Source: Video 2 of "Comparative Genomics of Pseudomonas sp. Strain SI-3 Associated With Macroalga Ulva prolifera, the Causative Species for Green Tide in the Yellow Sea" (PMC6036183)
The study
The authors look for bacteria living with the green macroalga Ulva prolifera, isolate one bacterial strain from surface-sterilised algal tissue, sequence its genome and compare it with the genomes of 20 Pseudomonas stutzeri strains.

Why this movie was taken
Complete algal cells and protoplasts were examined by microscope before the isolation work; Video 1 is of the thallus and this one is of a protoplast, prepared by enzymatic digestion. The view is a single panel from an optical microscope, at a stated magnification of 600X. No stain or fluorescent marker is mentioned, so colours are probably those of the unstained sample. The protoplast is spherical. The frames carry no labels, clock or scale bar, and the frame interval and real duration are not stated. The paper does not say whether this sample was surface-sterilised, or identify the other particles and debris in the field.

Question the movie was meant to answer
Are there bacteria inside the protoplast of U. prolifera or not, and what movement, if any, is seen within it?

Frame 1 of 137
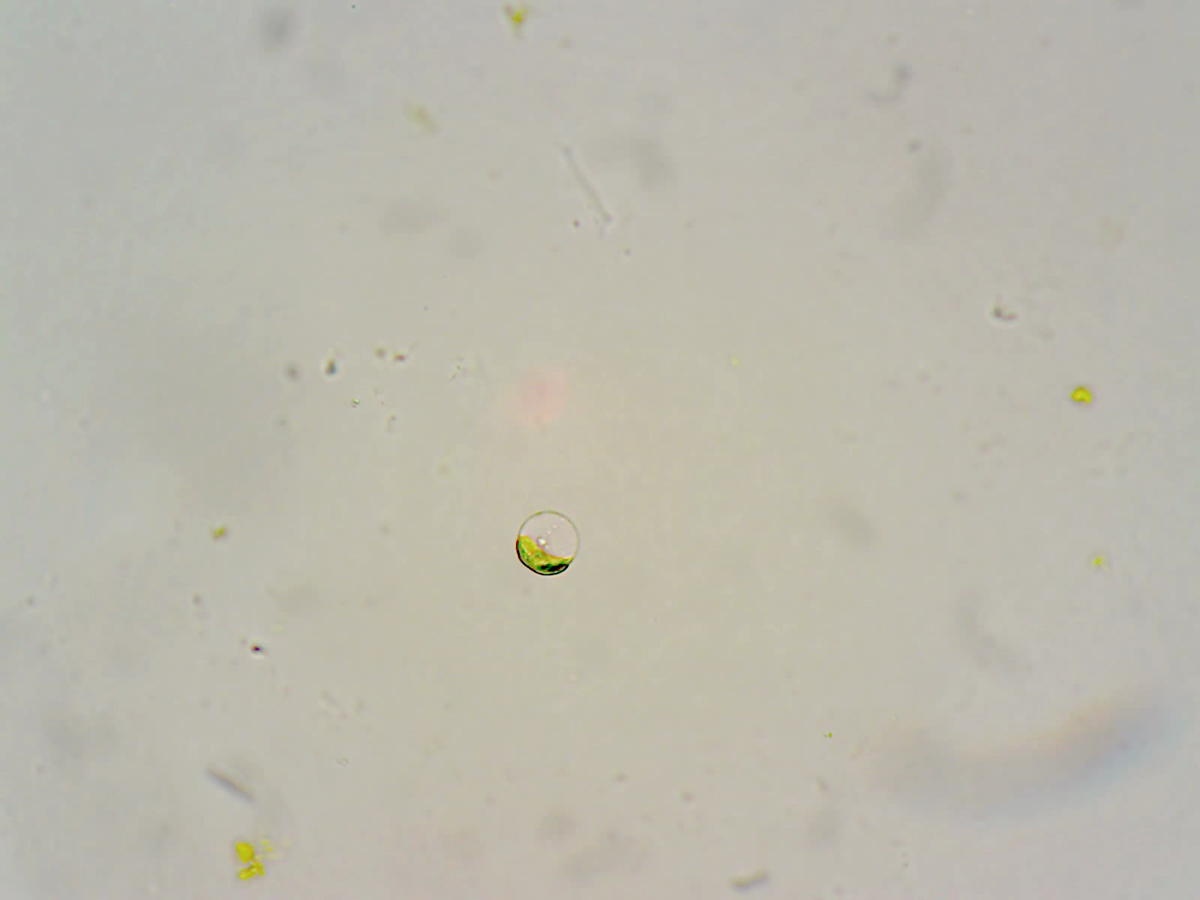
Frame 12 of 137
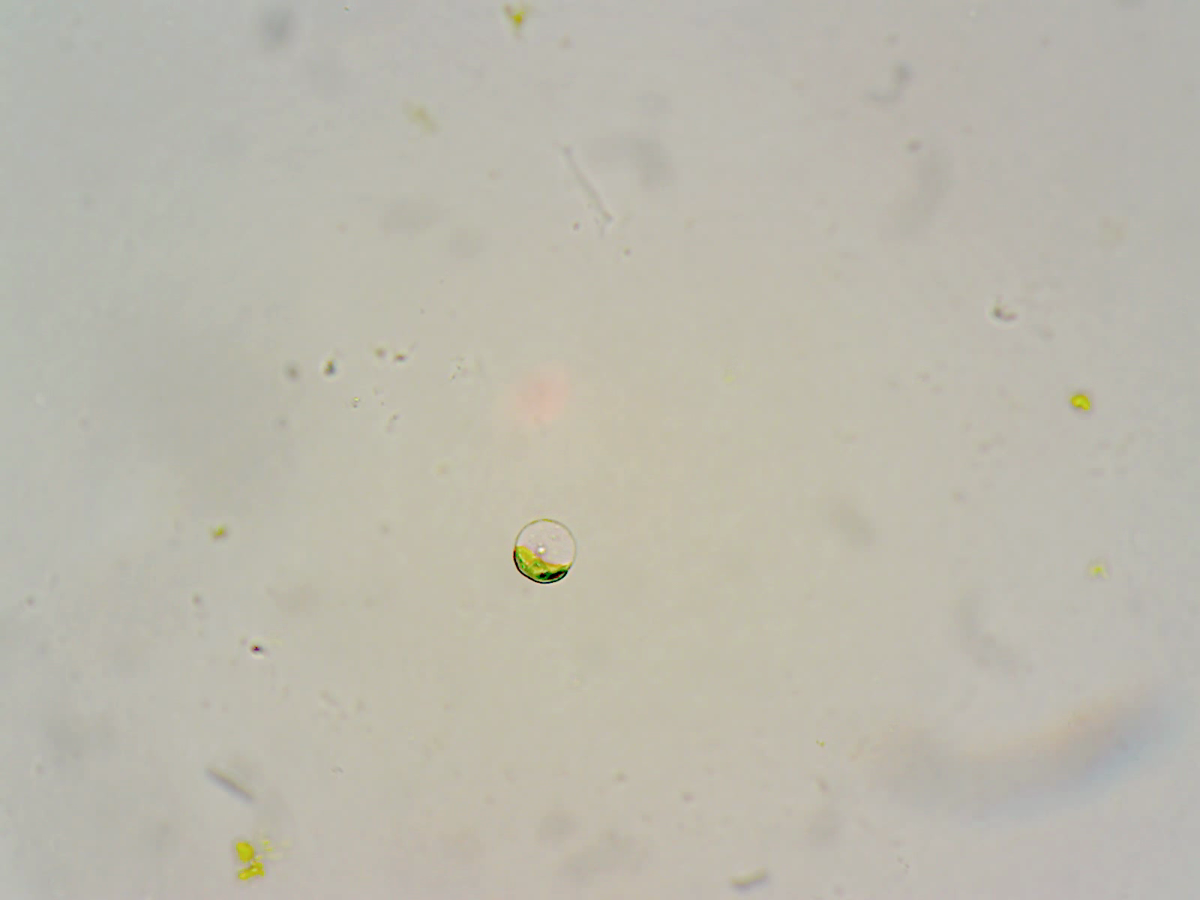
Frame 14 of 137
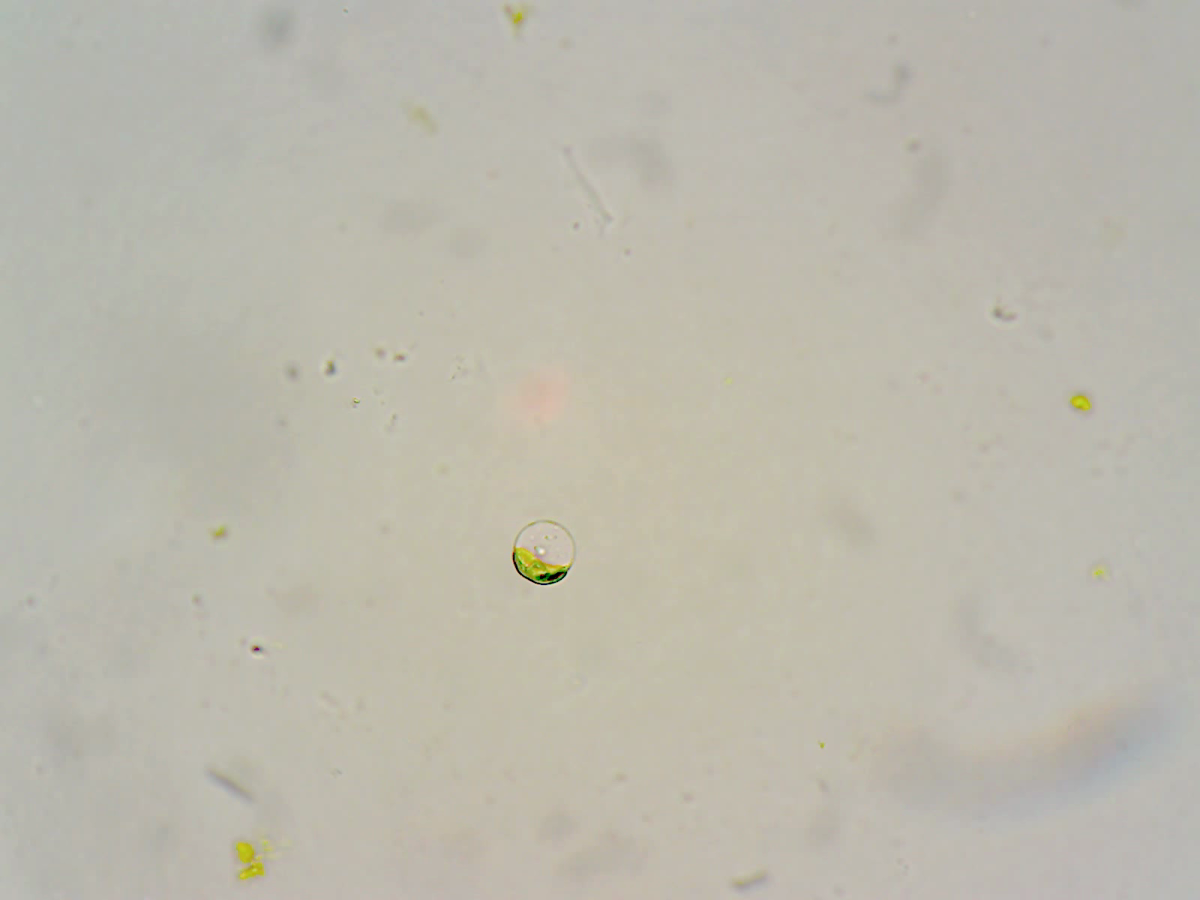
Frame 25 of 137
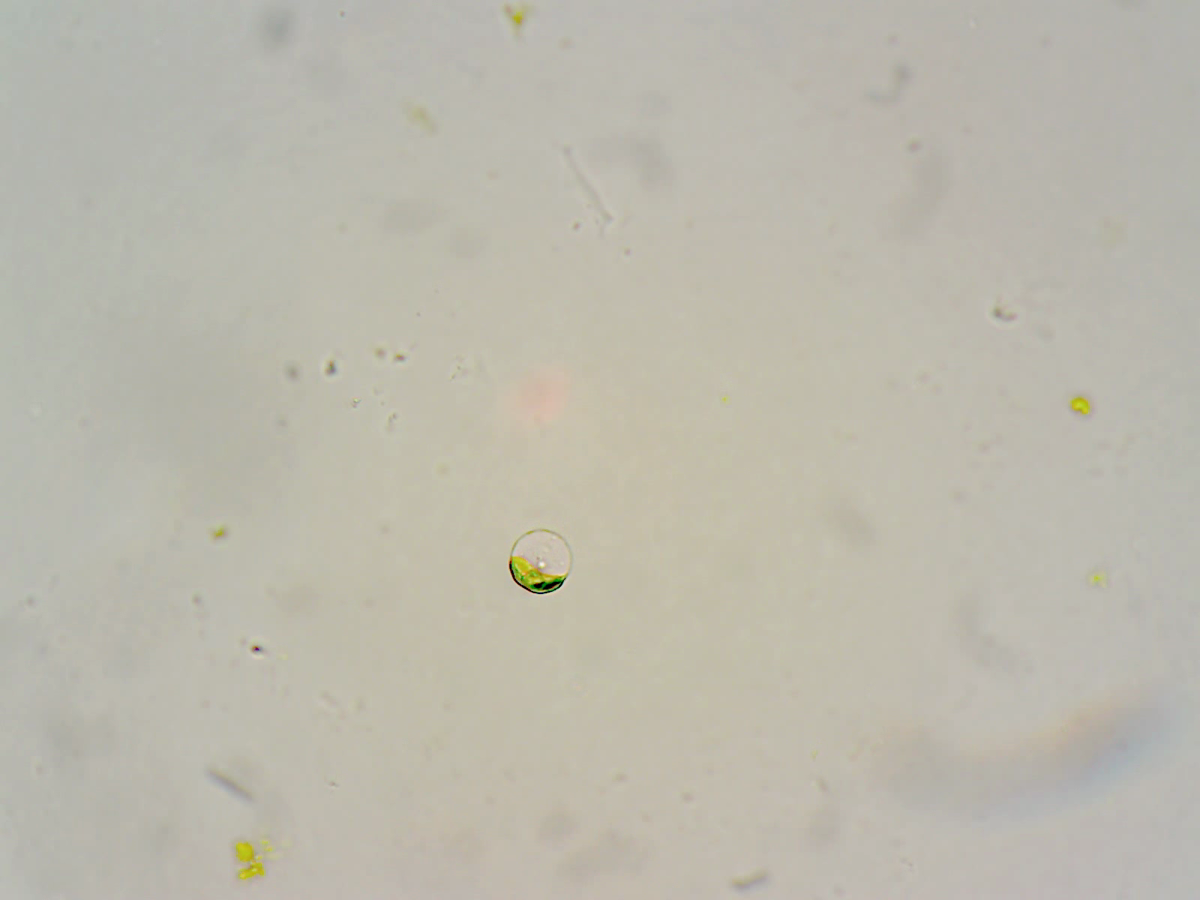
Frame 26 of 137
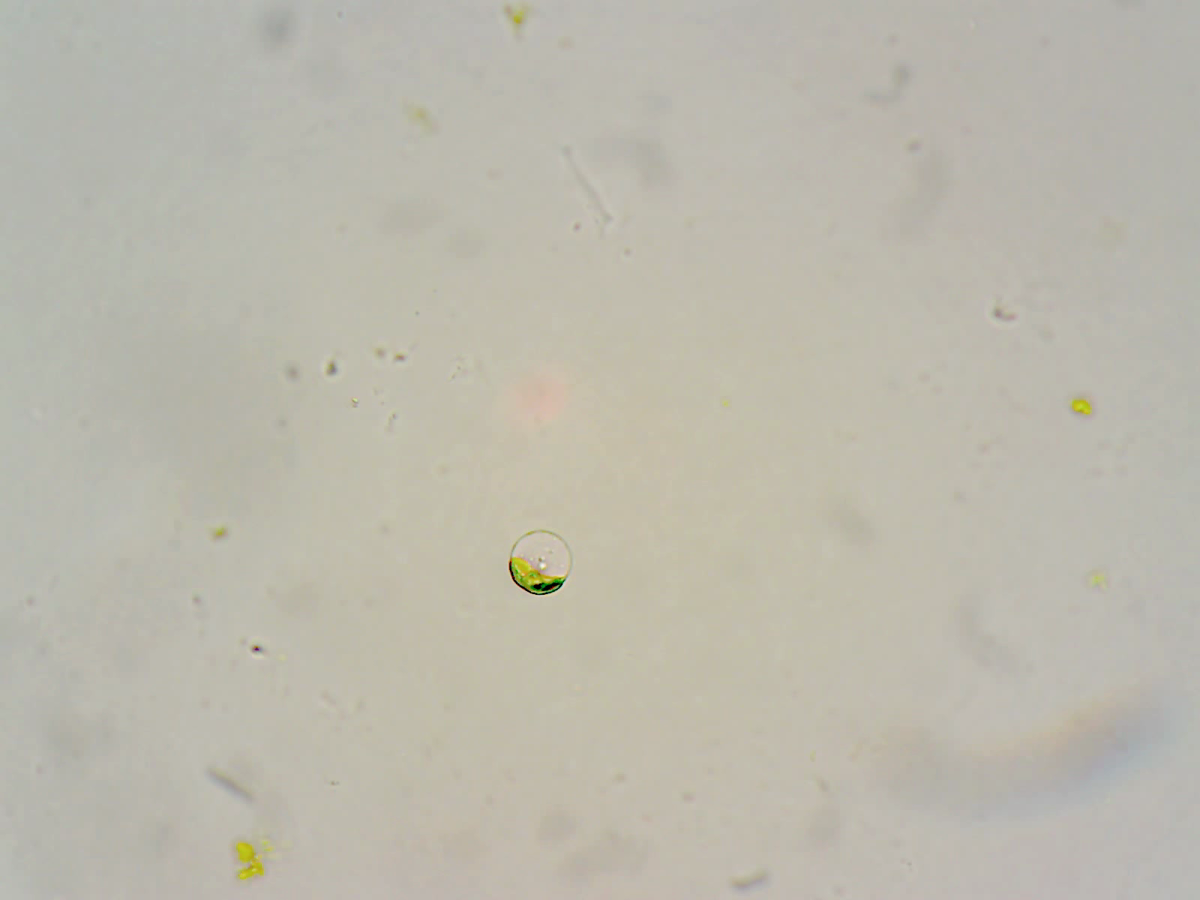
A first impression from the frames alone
The bright body stays near the projected centre of the cell, as if caught in the bottom or top of a round vacuole. The notes describe the body as lingering beside the plastid. By eye on the contact sheets, its excursions (to about frames 36 and 82) also start from and return to near the middle of the cell's outline, even as the plastid turns and its rim shifts. If the optical axis is vertical, a dense granule resting on the floor of a spherical vacuole, or a buoyant lipid droplet under its roof, would be trapped near that centre by the bowl-shaped wall. It would diffuse freely at short lags and its spread would then level off, as the summary reports. This would explain the confinement without a cytoplasmic tether or any attraction to the plastid, and would explain why the body stays visible while smaller dots come and go. The geometry is visible; the gravity trap is a guess, and the plastid rim also lies near the centre, so the two readings overlap.

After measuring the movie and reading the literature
Bright granule drifts along the plastid edge
In the one algal protoplast filmed, a bright granule stays near the cell's middle, but it moves much more freely along the nearby edge of the plastid than across it, which a simple gravity trap in a round bowl would not give.

The tests that would decide the gravity idea, namely focus stacks, tilting or inverting the chamber, and stains, cannot be run on this file. Everything here rests on one body in one protoplast in one movie.

The protoplast is a near-perfect circle with a plastid on one side filling about 35-40% of its area. A bright body, clearly larger than the dancing dots, moves in the clear space. The first reader suggested that it sits near the projected centre because it is trapped at the floor or roof of a round vacuole.

It is near the centre: 115 of 137 frames lie within a quarter of the cell radius. But it begins about 6 px off and stays off centre between its two excursions. The mean offset of 4.2 px cannot be told from zero in so short a record (p=0.30), so position alone neither supports nor refutes centring.

The shape of the wandering speaks against a simple bowl, which should look the same in all image directions. At a lag of eight frames the mean squared displacement is 7.7 px2 along the plastid edge and 1.7 across it. Simulated round traps and free walks give so strong a ratio in fewer than one run in a thousand. Small dots in the same cell move almost equally in both directions at the shortest lags and roam much farther across the rim direction, so drift of the cell or the fitted outline is not the cause.

Several measurements limit this. Only two of three thirds of the track line up with the rim; the middle third is elongated at a different angle. The body does not follow the slow turn of the plastid, though that test is weak this close to the centre. The model comparison favours anisotropy by only 3-5 AIC units. The gap to the plastid varies from 2.6 to 10.4 px.

What holds the body is untested. A plain reflecting wall reproduced the ratio in 0-5% of simulations, and a wall with a central trap in 0-5%, so a further restraint beside the plastid, such as a cytoplasmic layer or weak adhesion, is the best guess, at about 45%. A trap combined with a wall is disfavoured but not excluded.

The paper's caption mentions the body and says that bacteria push it passively; it was not tracked there. Dots pass close, but no persistent runs were seen, and pushing cannot be separated from thermal motion. Video 1 shows granules beside plastids in the intact cells viewed but no comparable sphere. The nearest paper opened, on banana cells, has the same ambiguity between Brownian particles and bacteria. What is left as new is small: the local anisotropy of one granule.

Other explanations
1. Gravity or buoyancy trap in a bowl centred on the cell, alone: about 5%. For: 115 of 137 frames within 0.25 R; mean offset not significant; AIC only slightly worse. Against: isotropic traps give the observed ratio in 0.07% of runs.
2. Such a trap plus the plastid wall: about 15%. Three simulated versions reached the observed ratio in 0%, 1.7% and 5% of runs. Parameters were chosen by hand, so this is disfavoured, not excluded.
3. Plastid wall and near-wall drag, no attraction: about 15%. Ratio and narrow gap together in 4.7% of runs with drag, 0% without; an earlier 1-D test of the narrow band alone gave 6-43%.
4. Pushed by bacteria, the authors' account: about 10%. Dots pass close; step correlations -0.11 and -0.20 show no persistent runs; without clock or scale it cannot be separated from thermal motion.
5. Tracking or drift artefact: about 5%. Dots in the same frame lack the effect at short lags. The rest is unassigned.
Focus does not decide: body width stays 3.7-4.4 px while rim contrast falls, and a small refractile sphere focuses light off its own centre.

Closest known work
PMC6036183 (source, passages opened): same body noted as moving and as pushed by bacteria. Left as new: only the tracked position and the along/across anisotropy of one body.
PMC4038436 (passages opened), nearest other paper: banana cells and protoplasts with 'Brownian motion'-like micro-particles that the authors call endophytic bacteria, some intravacuolar. Same ambiguity; different organism; no plastid-linked confinement in the passages read.
PMC7332688 (passages opened): algal polyphosphate granules, a possible identity only.
PMC5181587 (listing only, not opened): amyloplast and vacuole dynamics in gravity sensing. 
Searches 7, 8, 9, 14, 15, 18 and 19 listed nothing on granule centring in an Ulva protoplast.

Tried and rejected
First tracker locked onto the plastid; replaced. Elongation of the point cloud alone was not used as proof, since random walks are elongated; lagged ratios with simulations were used. Whether the body follows the plastid's turn: no positive correlation (-0.23). Wall-only and wall-plus-trap simulations run. Dot control run; short tracks limit it to lags of 5 or less. Physical diffusion and settling not estimated: no clock or scale in this movie, and Video 1's scale bar and clock cannot be safely transferred.

